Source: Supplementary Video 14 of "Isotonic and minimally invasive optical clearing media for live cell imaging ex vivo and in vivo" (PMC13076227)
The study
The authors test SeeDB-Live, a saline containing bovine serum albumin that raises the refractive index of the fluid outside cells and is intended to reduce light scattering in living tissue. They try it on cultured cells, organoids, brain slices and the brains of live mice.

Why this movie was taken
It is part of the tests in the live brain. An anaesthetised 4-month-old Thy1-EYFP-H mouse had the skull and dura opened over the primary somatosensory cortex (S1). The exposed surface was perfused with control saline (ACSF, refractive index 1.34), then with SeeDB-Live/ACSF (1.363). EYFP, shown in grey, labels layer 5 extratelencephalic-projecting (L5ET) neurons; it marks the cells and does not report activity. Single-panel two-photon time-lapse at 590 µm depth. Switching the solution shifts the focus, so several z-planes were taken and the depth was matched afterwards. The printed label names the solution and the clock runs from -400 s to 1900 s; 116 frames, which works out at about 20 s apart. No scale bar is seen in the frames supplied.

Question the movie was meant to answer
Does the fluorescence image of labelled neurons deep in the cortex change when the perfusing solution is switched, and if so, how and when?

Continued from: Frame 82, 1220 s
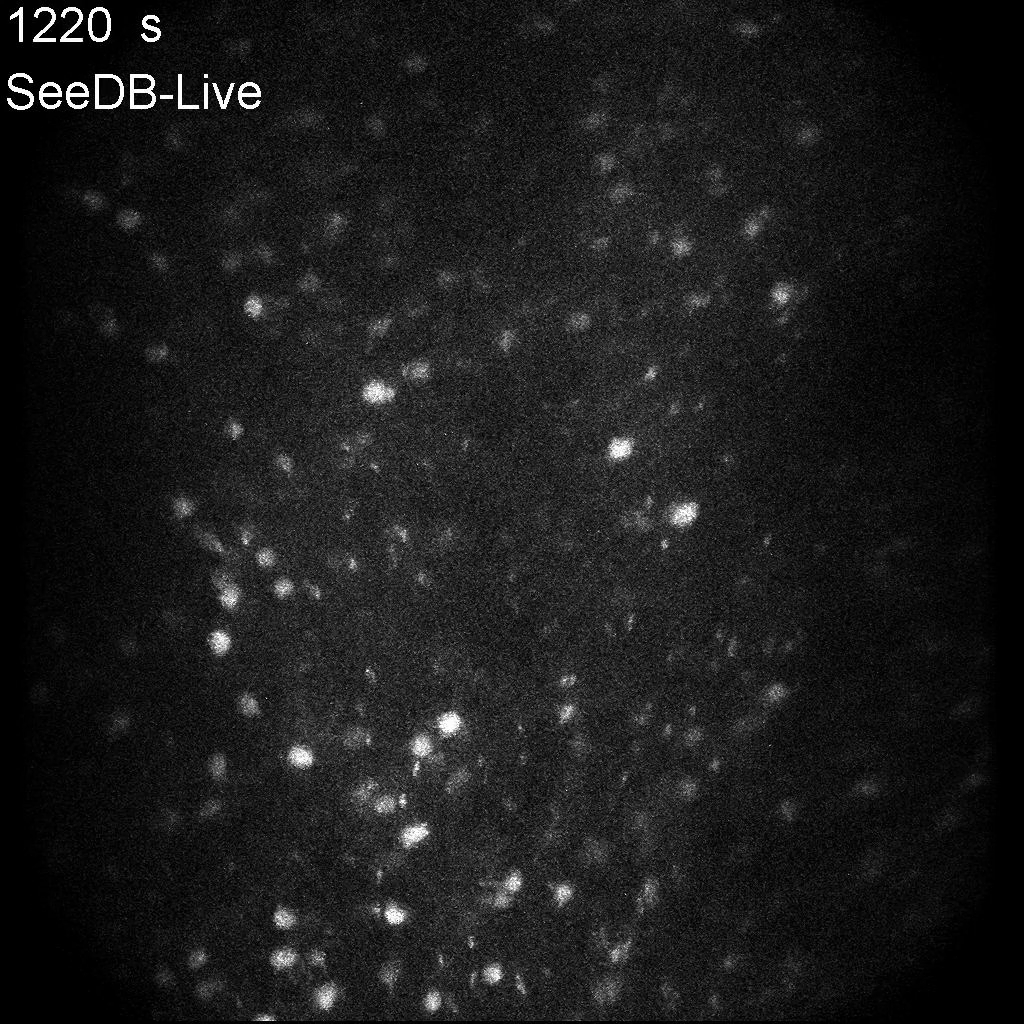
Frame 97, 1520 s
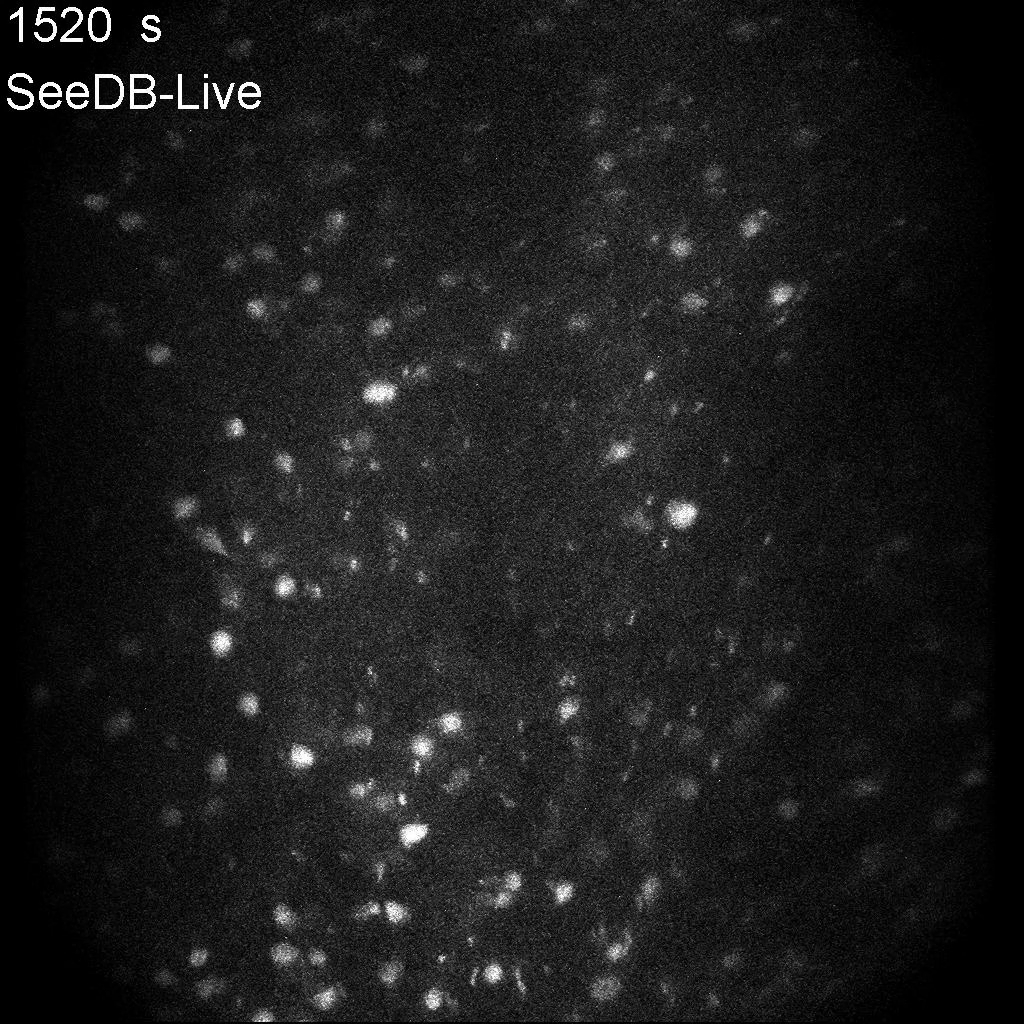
The layer 5 neurons hold the visibility they had gained, and the clearing is now near a plateau. Moments that sample similar planes, at 1160 and 1520 s, differ by only about 15%, so any shared gain left is small. By the same square-root scaling, albumin would have spread only about 225 µm, so these cells probably still benefit from better-matched cortex above them rather than from albumin around them.

Individual cells change in opposite directions, and they now do so in step. The upper soma of the lower cluster, one of the two brightest right-hand cells and two somata in the left cluster dim together at 1440 s, recover by 1460–1480 s and fade again at 1500–1520 s. A soma to the right of the left cluster brightens as they dim at 1440 s and falls back at 1460 s. One left-cluster soma shows a tapered outline at 1520 s, probably where a dendrite leaves it. A shift of several micrometres, a sizeable fraction of a soma's depth, could produce this mixture; EYFP loss or renewed scattering should not reverse within 20–40 s or spare neighbours so selectively. The persistent cell arrangement and fine dendrite-like streaks indicate that the optical improvement lasts, without gross lateral distortion of the tissue.

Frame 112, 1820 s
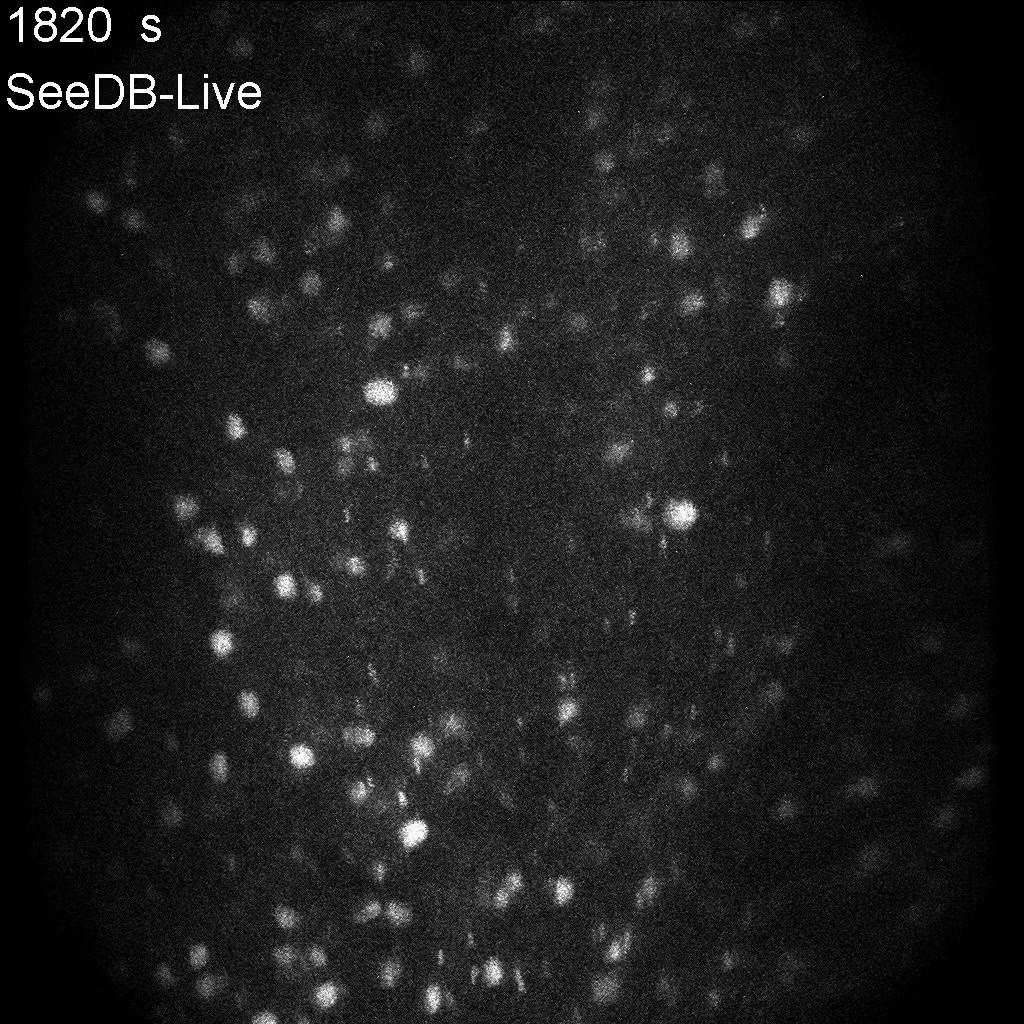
The layer 5 neurons keep their improved visibility through 30 minutes of SeeDB-Live, without a further gain shared across the group: when moments that sample the same plane are compared, typical contrast differs by no more than a few percent. The square-root estimate now puts albumin spread at only about 245 µm, so better-matched cortex above the cells remains the likely explanation, though the movie does not show albumin itself.

The remaining changes come in linked sets. The upper soma of the lower cluster, one of the two brightest right-hand cells and two in the left cluster are weak at 1560 s and bright at 1640–1700 s. They then flicker together from one time point to the next, weak at 1740, 1780 and 1820 s and stronger in the left cluster and lower cluster at 1760 and 1800 s. A soma right of the left cluster does the reverse over the slower swing. Such opposing, reversible changes strongly support cells lying at slightly different depths passing in and out of the sampled plane, not EYFP turnover or lost clearing. The soma that tapered at 1520 s is now rounder, as expected if the plane cuts its body instead of a dendrite base. The stable arrangement shows no gross lateral swelling, but normal physiology is untested here.

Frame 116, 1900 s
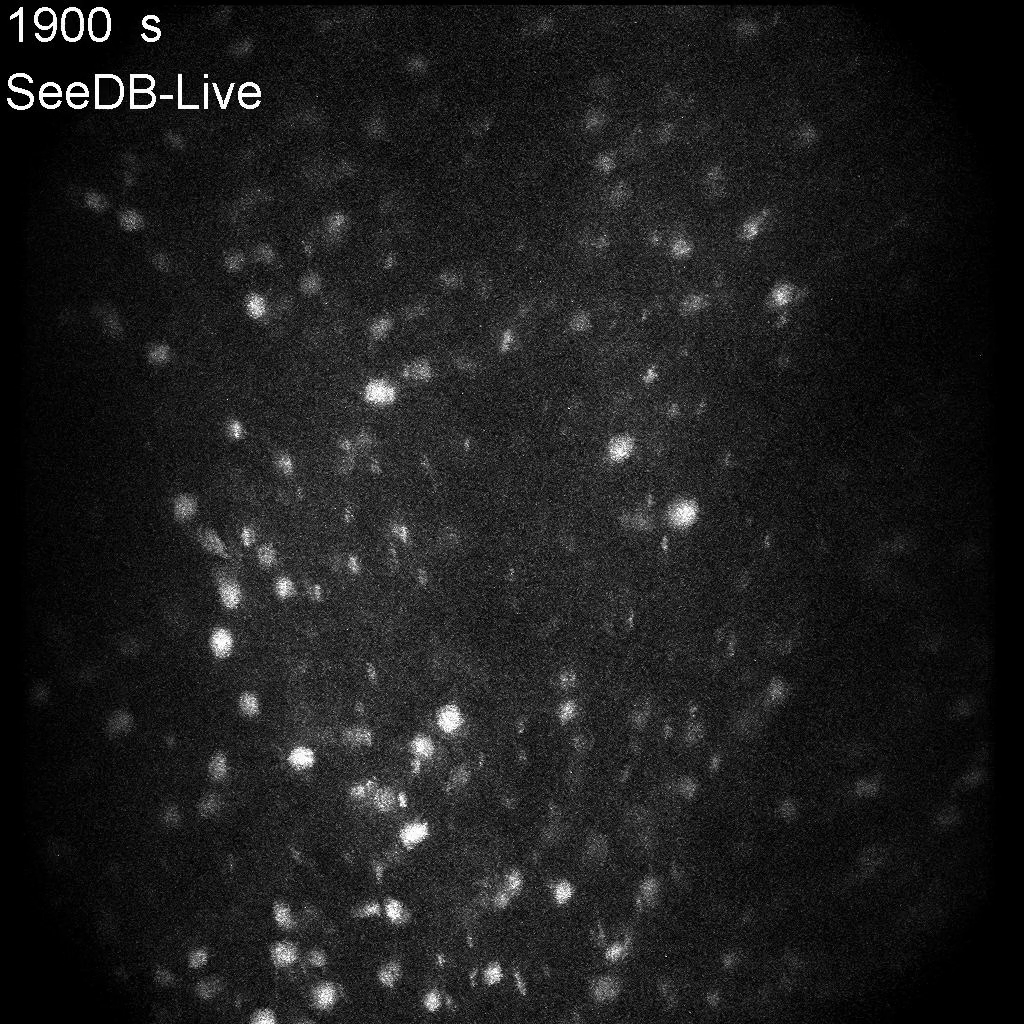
The layer 5 neurons end the movie on the same plateau, still far more visible than under ACSF, the typical cell having about three times its control contrast. The linked set that was weak at 1820 s returns in one 20 s step: the upper soma of the lower cluster, one of the two brightest right-hand cells and members of the left cluster are bright by 1840 s and remain so, while some neighbours dim. Cells in separate clusters switching together so fast fits a shift of the sampled plane, not altered EYFP or scattering. A left-cluster soma tapers again by 1900 s, probably cut near its dendrite base.

Overall, the switch brought an optical disturbance, a recovery to the control level that took about four minutes, one abrupt shared step at 360 s, and a gradual gain until roughly 20 minutes. The slow phase favours albumin gradually index-matching the cortex above. Aberration must also matter: living mouse cortex measures about 1.36 in other work (PMC10849036), close to SeeDB-Live, but a better-matched immersion fluid alone should act at once. Entry along the sheaths of penetrating vessels, which surface tracers use in other work (PMC5578736), cannot be excluded. Without a return to ACSF, reversibility remains untested, as does neuronal function.

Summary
Layer 5 extratelencephalic neurons carry cortical output from S1. At 590 µm, seeing their EYFP requires light to cross hundreds of micrometres of membranes and watery extracellular fluid whose refractive indices differ. Under ACSF (-400 to -20 s) cells and light path were stable as a group: a few somata stood out and most barely exceeded noise. At the switch (0–20 s) known cells blurred or vanished, and typical contrast fell to about 40% of control, probably from mixing solutions and a shifted focal plane. Cells returned in their old positions, regaining the control level only at about 240 s. Nearly all then jumped by about 30% together at 360 s, too fast for diffusion and probably a focus improvement. A gradual gain followed, to about twice control by 620 s and almost three times by 920 s, slowing into a plateau by about 1300 s. Meanwhile some cells alternated in linked sets as the sampled plane shifted. The stable lateral arrangement argues against gross swelling across the field. Albumin gradually matching the extracellular fluid to cell contents, first in superficial cortex, probably explains much of the slow gain; albumin itself was not imaged.

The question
Yes, the fluorescence image changes after the switch. Labelled neurons end brighter, sharper and more numerous above noise, by about threefold in typical contrast, after several minutes at or below control quality. The 20 s frame shows the disturbance, 320 s a return to roughly the control level, 620 and 920 s the improvement, and 1520 and 1900 s its persistence. Most gain came within about 15 minutes. The movie therefore answers whether and when clearly, but why only partly. Gradual gain shared by most cells favours reduced scattering, yet the 360 s step, imperfect depth matching and altered aberration also contribute. In the study's companion depth stack, taken at constant laser power, layer 5 somata are likewise brighter in SeeDB-Live; in its olfactory bulb slice at 150 µm, signal also dips at the switch and then climbs over many minutes. The present movie shows one field in one animal, without ACSF washout or a parallel ACSF-only recording. It does not test neuronal function.

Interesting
1. The gain is graded across the field: about sevenfold for cells on the left, fourfold in the middle and only twofold on the right. Diffuse glow rises by more than half on the left and hardly at all on the right. Albumin may enter unevenly, the light may reach the left better after the switch, or the plane may have tilted into more densely labelled tissue. Confident in the gradient, low confidence in uneven entry. Test: perfuse fluorescent albumin, label vessels and compare full stacks.

2. A central zone between the left and right groups stays poor in bright somata even at 1900 s. Its diffuse glow is about as strong as on the right, which makes deep shadow from a vessel less likely than sparse transgene expression or real clustering of these neurons. Moderate confidence in the gap, low in its cause. Test: image vessels, then stain all layer 5 extratelencephalic neurons in sections.

3. Short streaks with similar orientation recur among the lower cells. They may be obliquely cut apical dendrites from deeper neurons; cortical apical dendrites are described as forming bundles (PMC5469893). Two others diverge from one lower soma, more like its own dendrites. Fairly confident they are processes, less so that they are bundled, since motion or aberration can elongate small structures. Test: trace them to their somata in fine z-stacks.

